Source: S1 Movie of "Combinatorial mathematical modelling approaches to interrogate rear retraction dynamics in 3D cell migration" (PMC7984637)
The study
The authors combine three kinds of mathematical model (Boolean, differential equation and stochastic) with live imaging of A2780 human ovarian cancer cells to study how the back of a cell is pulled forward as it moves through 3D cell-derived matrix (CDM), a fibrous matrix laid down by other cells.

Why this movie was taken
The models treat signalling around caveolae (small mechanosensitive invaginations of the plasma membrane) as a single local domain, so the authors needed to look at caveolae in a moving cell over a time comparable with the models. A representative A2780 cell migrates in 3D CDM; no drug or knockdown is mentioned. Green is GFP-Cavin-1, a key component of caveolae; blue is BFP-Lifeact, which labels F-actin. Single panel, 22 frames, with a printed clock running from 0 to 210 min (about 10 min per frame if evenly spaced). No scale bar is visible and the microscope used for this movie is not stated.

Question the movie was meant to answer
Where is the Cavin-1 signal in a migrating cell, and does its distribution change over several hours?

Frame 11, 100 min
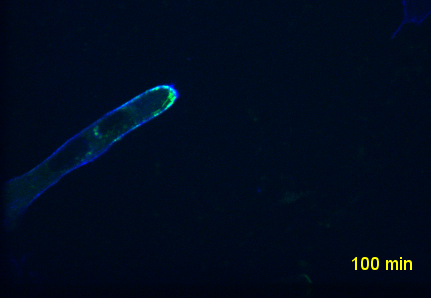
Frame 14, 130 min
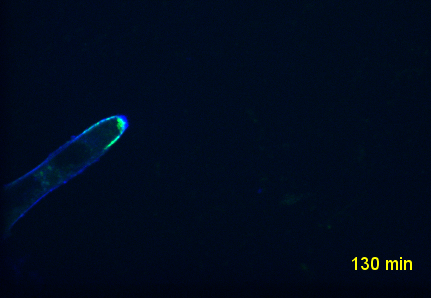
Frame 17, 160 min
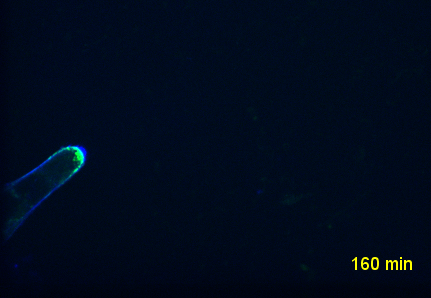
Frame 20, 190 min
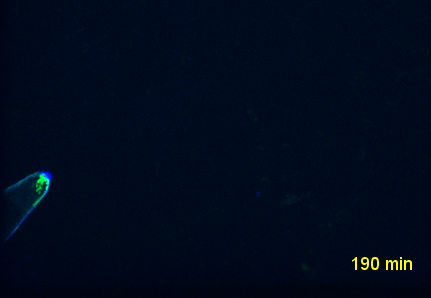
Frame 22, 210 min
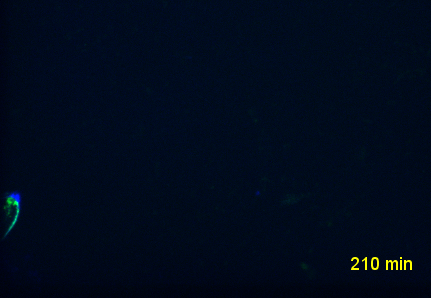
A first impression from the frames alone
The polar Cavin-1 clump opens into a granular, strand-like network extending into the cell and partly separate from the rear surface. Seen: a compact polar clump sends out short strands at 150 min, is parted from one flank by a dark gap at 170 min, loosens into granules by 180-190 min and stretches into branched strands by 200 min. A continuous Cavin-1 line remains on that flank and there is no matching Lifeact network. Known: caveolae can cluster into rosettes and deep surface-connected invaginations, and these are hard to tell from internal carriers by light microscopy. Inference: a shrinking rear may store surplus membrane in a caveola-rich folded or tubular reservoir, which would buffer tension and give the modelled domain a second compartment. A tilted rear membrane crossing the focal plane is the main alternative.

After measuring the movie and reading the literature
Caveola protein piles up inside retracting cell rear
In the one crawling cancer cell filmed, a caveola protein that first lay as a thin line along the back edge built up over about an hour as a granular, actin-poor mass just inside the back, partly separated from the edge by a darker gap.

This rests on one cell (1 of 1), and the tests that would settle mechanism, a z-stack with a membrane marker and a surface-quench assay, cannot be run on this movie.

The source paper treats rear signalling as one point tied to caveolae on the bounding membrane and cites the movie to show that caveolae persist there. They do persist, but their arrangement changes.

From 20 to 70 min Cavin-1 is a thin line along the rear, with 1.6% of the polar excess more than 7 px inside. Strands parallel to the lower flank appear at 90-100 min and subside. A larger build-up follows: short inward strands at 150 min, a partial gap at 170 min, granules at 180-190 min, strands at 200 min. The inner share averages 9.7% in frames 15-18 and 24.5% in frames 19-21, while the inner share of Lifeact stays near 1%. An earlier version of this measurement had faulty outlines in the last frames; it is withdrawn and the corrected effect is smaller. At 190 min the gap reads 37 grey levels between peaks of 162 and 182. A branched network is beyond the resolution and sampling.

The main alternative is membrane above or below the focal plane. Ordinary actin-bearing cortex would bring Lifeact inward, and it does not; line widths also stay stable through frame 20. In frame 21 the green line widens, and a caveola-rich sheet poor in Lifeact is not excluded. Low Lifeact also fails to identify caveolae, since cytoplasmic puncta are Lifeact-poor too, and overexpression is a real concern.

I favour a caveola-rich, actin-poor pool inside the rear, as clusters, folds or vesicles, at about 55%. Its connection to the surface, its function and its cause are untested. Three parts of the proposed story came out negative or weak: the rear does not clearly shrink; transfer from rim to interior is not shown; and the association with slowing does not survive detrending.

The idea is known. The group's 2019 paper reports multilobed caveolae and vesicles at the rear, suggests a membrane reservoir, and leaves open whether some caveolae are internal. Tomography of RPE1 rears shows caveolar networks. What remains new is the time course in a living, unperturbed cell. No source figure opened shows it (Figs 5-7, S5, S6), and the other three movies lack Cavin-1.

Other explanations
1) Upper or lower rear membrane, or a crease of it, crossing the focal plane (about 28%). FOR: apparently a single plane, tapering pole, green flank broadening in frame 21, somewhat more blue in frames 17 and 22. AGAINST: ordinary actin-bearing cortex should bring Lifeact inward, yet its inner share does not rise, and line widths are stable through frame 20. NOT EXCLUDED: a caveola-rich sheet poor in Lifeact; the en face Cavin/Lifeact ratio was never measured.
2) GFP-Cavin-1 overexpression, aggregation or lysosomal build-up (about 15%). FOR: Yeow 2017 warns that overexpressing single caveolar components is artefact-prone; cytoplasmic puncta in this cell are also Lifeact-poor (dB 1.5-13.5 for dG 42-61), so low Lifeact does not identify caveolae. AGAINST: the mass forms only at the rear pole, beside the rim. Expression level unknown.
3) Misregistration, defocus, display or matrix debris (about 2%). AGAINST: offset far below strand depth of 6-8.5 px from cortex, stable widths, faint debris.

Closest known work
Nearest, PMC6863396 (Hetmanski 2019, opened): same cell line and matrix, same group. Rear membrane accumulates without significant internalisation over 5 min; sTEM shows multilobed caveolae and caveola-associated vesicles; caveolae 'could act as a membrane reservoir'; unnecked caveolae may be internal, and internalisation may matter when cells turn or arrest. What is left as new: a light-level time course, in 1 unperturbed retracting cell, of an actin-poor interior Cavin-1 pool growing beside a persistent surface line.
PMC11509677 (Martin 2024, opened): tomography of dense caveolar clusters and networks at RPE1 rears, mostly surface-connected. Differs: fixed, nanometre scale, no growth over time.
PMC5640515 (Yeow 2017, opened): EHD proteins build caveolar clusters with potential to extend stretch buffering. Differs: fibroblasts, not migrating rears.
Search abstracts only, not opened: PMC9859760 (dolines), PMC6925243 (FBP17 rosettes), PMC4505459 (caveolin retrieving Rac1 from rear and sides).

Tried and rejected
A check crashed. A check inner shares and rim widths for frames 19-21, and a check inner, rim and cytoplasm values for the same frames, are withdrawn because the outline left the dim cell body unfilled; replaced by checks. Raw green-blue correlation inside the pole (0.6-0.8 in most late frames) looks like shared signal, but both channels fall with distance from the rim; replaced by distance-matched excess and inner Lifeact share. Pattern persistence (0.58-0.67 for 14-15, 15-16 and 16-17; 0.28, 0.13, 0.71 for the next three steps) is not used to follow single strands. Tested and not supported: shrinking rear, rim-to-interior transfer, coupling to slowing after detrending. Frames 1-2 excluded: a neighbouring cell touches the pole; frame 22 excluded from checks: cut by the field edge.

